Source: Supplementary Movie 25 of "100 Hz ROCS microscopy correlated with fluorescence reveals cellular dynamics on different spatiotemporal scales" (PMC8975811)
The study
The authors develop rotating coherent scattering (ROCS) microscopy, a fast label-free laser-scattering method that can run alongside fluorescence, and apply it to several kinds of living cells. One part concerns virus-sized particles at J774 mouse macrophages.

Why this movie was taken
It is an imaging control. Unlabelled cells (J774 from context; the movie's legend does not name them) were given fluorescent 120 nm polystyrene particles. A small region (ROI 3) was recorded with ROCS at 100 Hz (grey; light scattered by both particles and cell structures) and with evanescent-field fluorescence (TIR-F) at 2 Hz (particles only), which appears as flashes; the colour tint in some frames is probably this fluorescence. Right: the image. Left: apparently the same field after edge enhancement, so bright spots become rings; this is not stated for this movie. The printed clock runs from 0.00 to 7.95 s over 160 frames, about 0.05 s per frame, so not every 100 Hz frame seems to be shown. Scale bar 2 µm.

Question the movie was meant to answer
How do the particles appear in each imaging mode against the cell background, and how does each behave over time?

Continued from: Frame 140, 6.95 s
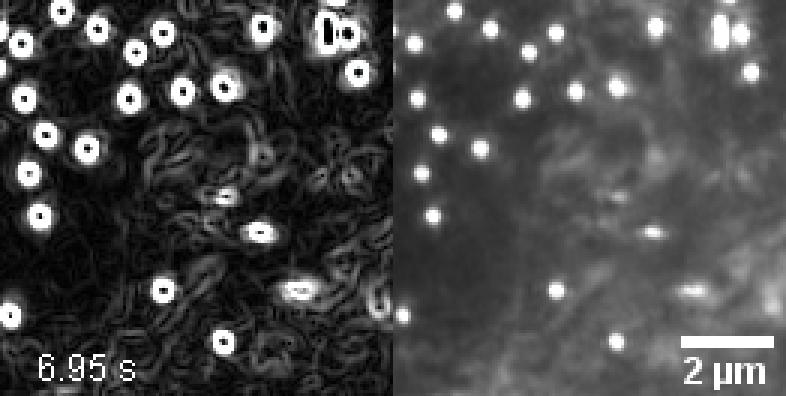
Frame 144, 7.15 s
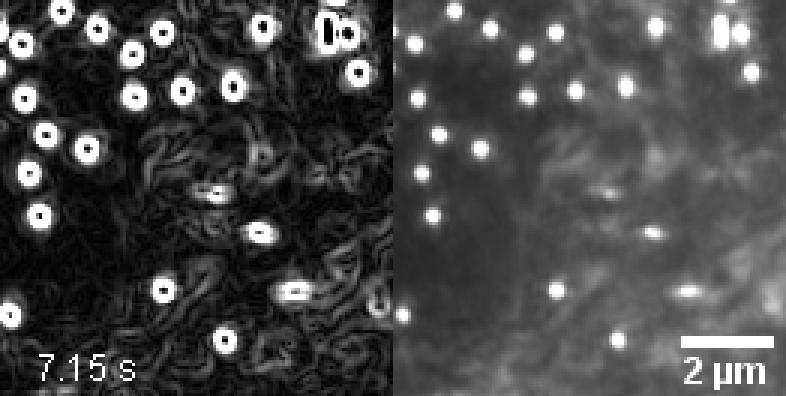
The rebound bead is exploring a short tether without being released. It swings back about 0.15 µm between 7.05 and 7.10 s, cancelling its step at 6.85 s; a reversible excursion suggests thermal motion on a tether, not transport. Its second attachment has now lasted about 0.9 s. Another bead two places to its left shifts about 0.1 µm the same way, but the bead between them stays put, so neither flow nor a sliding membrane sheet moved them together.

The rebound bead's fluorescence is again broader than when it was free, and extends to the side where it had been resting. Its swing across the exposure could explain that; a second bead held beside it remains possible, although its scattering is single.

The central pair lies about 0.6 µm apart. Since the start its lower member has moved about 0.5 µm in nearly one direction, while the upper one has wandered back and forth; so the lower bead is probably carried slowly with the cell surface, at about 0.06 µm/s. Surface contours barely change within this interval.

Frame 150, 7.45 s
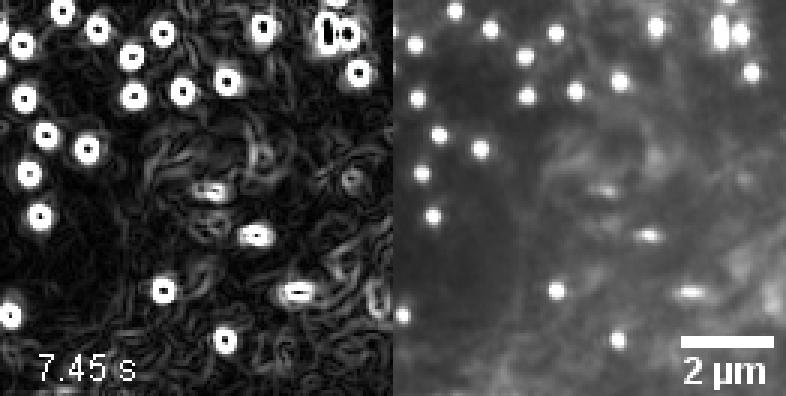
Thermal motion keeps working the held beads against short tethers without breaking any. The rebound bead's second attachment has now lasted about 1.2 s, three times its first; this favours a stronger or multiple-bond contact, with membrane or glass still possible.

That bead rests until 7.25 s, edges about 0.1 µm up and back, then steps roughly 0.15 µm between 7.40 and 7.45 s while its nearest neighbour barely moves. Its earlier swings were mainly sideways, so the tether lets it explore two directions. Its outline alternately stretches and tilts, which suits motion during exposure, or a rocking doublet.

By 7.25 s the weak right-hand bead's paired scatterers give way to one compact spot where the right-hand one lay, again favouring retention with changing interference. The oblique contour beside the lower central bead shortens by 7.25 s and stays short, perhaps a membrane fold shifting or changing height; the main cell contours persist.

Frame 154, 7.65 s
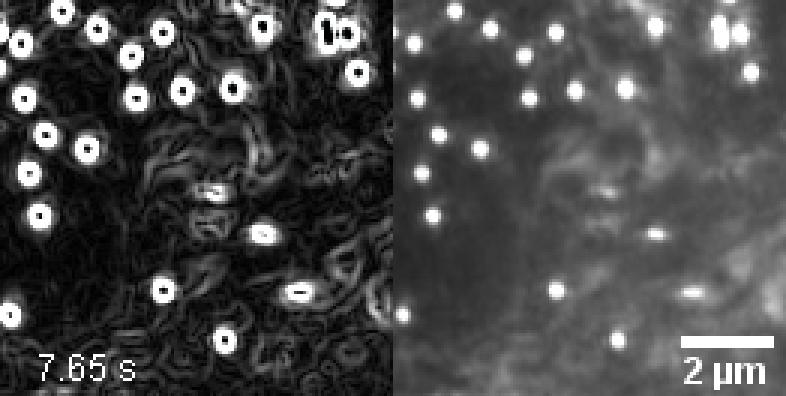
Held beads keep exploring their tethers, and no contact breaks. The rebound bead at the end of the upper row drops back by 7.50 s and ends about 0.2 µm from its 7.45 s position, undoing the last step as thermal motion on a tether would. Its second attachment has now lasted about 1.4 s. Its fluorescence at 7.50–7.60 s is again broad and bright, for the third exposure running, so a brief passer-by is an unlikely cause; repeated swinging close to the glass, or a second bead attached to it, would explain it better.

The bead just right of the central pair rests until about 7.55 s, then its elongated scatterer jumps about 0.15 µm sideways by 7.65 s; bead motion or interference with nearby membrane could do this.

The weak right-hand bead still fluoresces before its compact scattering dissolves into streaks at 7.65 s, again suggesting interference or a height change. A diffuse scatterer appears near the upper edge, unidentified. At the lower right, contours sharpen slightly, but their broad pattern persists.

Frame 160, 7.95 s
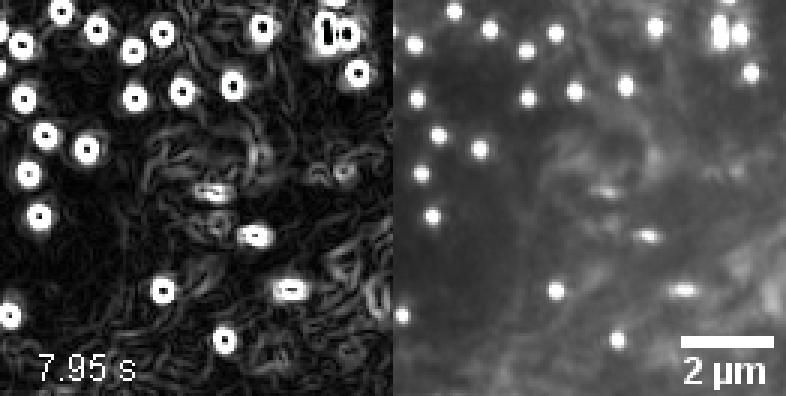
The tethers hold to the end. The bead just right of the central pair slides back about 0.15 µm by 7.85 s, cancelling its jump at 7.65 s, so that was a reversible swing or changing interference. The bead-associated scatterer at the lower right moves about 0.15 µm the same way, mostly by 7.70 s, but stays within its usual range. With the adjoining contours hardly moving, separate thermal swings are likelier than the cell surface shifting both.

Slow carriage is a separate matter. The curved contour above the pair and the rod-like fold have slid about 0.25–0.35 µm since 0.00 s, while beads on the texture-poor left side are within about 0.03 µm of where they began. Cortical flow could do this, though a gradual height change could mimic some of the contour motion.

The rebound bead at the end of the upper row swings about 0.1 µm by 7.70 s and returns by 7.85 s, its second attachment reaching about 1.7 s; the capture seen at 0.90 s has lasted about 7 s, still without clear uptake.

The weak right-hand bead's paired scatterers reappear by 7.95 s, again suggesting changing interference. The diffuse scatterer near the upper edge has gone, unidentified, as no exposure falls here.

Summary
Thermal motion delivers virus-sized beads to a macrophage (J774 from context) and the glass beneath it; adhesion decides which stay. Some twenty beads or small groups were already near the glass at 0.00 s. Those on the texture-poor left side stayed within about 0.03 µm on average through 7.95 s. Several lying among cell structure instead drifted 0.15–0.5 µm, at about 0.04–0.06 µm/s, alongside nearby contours. One new bead arrived at the upper left by 0.90 s and stayed about 7 s, jittering as if on a flexible tether. Other beads visited briefly and vanished, at the right edge (0.00–0.35, 3.50–3.60 s), the far left (1.40–1.65 s) and beside the aggregate (5.00–5.25 s); one wandered across the centre from about 4.0 to 4.8 s. Another bead stopped beside the upper-left group for about 0.4 s, was free by 5.95 s, and probably stopped again about 1.25 µm away by 6.25 s, ending the upper row and swinging about 0.15 µm until the end. The cell's folds, probably ruffled membrane or cortex, kept their broad pattern while finer contours shifted. The movie shows no clear uptake, and whether membrane or glass holds each bead is undecided.

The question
Partly answered. Fluorescence exposures (0.00–0.10, 0.50–0.60, 1.00–1.10 s and every half second after) show beads without cell background. In ROCS, most beads are compact and bright above the fainter cell texture (2.15, 7.95 s), and the aggregate resolves into an elongated scatterer and a neighbour. Near cell structure, however, the weak right-hand bead loses its compact scattering while still fluorescing. The central pair gives one diffuse patch when 0.3–0.35 µm apart (0.00–1.10, 4.00–5.10 s) and two streaks when 0.4–0.65 µm apart, so bead-to-bead distance shapes its scattering. A dim fluorescent bead near the upper edge has no compact scattering at all. ROCS alone could miss such beads. Behaviour separates well into held, tethered, slowly carried, visiting and rebinding beads. Fast visitors often fall between exposures, leaving their identity uncertain, and neither signal shows what holds a bead.

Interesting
First, one bead probably bound, escaped and bound again (5.50–6.25 s), the second stay lasting at least 1.7 s. It was steadier in its first, shorter stay (under 0.05 µm from 5.65 to 5.90 s) than in its second. Weak, reversible bonds could let virus-sized particles sample several sites. I am moderately sure; continuous fluorescence tracking, with cell-free glass and scavenger-receptor blocking as controls, would test it.

Second, beads among cell structure drift and look elongated or dissolve, whereas those on the left stay compact and still. The lower bead of the central pair moved about 0.5 µm by 7.00 s and the dim upper bead about 0.3 µm by 6.00 s, both broadly along with moving contours. The pace, 2–4 µm/min, resembles actin retrograde flow and virus carried by it on HeLa protrusions, each about 2 µm/min [PMC2518865]. These beads may be attached to flowing cortex or already internalised, the others stuck to glass. I am fairly sure of the contrast, less of its cause. A membrane label, a dye-quenching test for internalised beads and actin inhibition would help.

Third, curved contours above the central pair, faint at 0.00 s, become a loop by 4.65 s and a broader arc by 7.95 s. This could be a ruffle or an early cup, or just a height change; confidence is low. Membrane and actin labels during ROCS would decide.

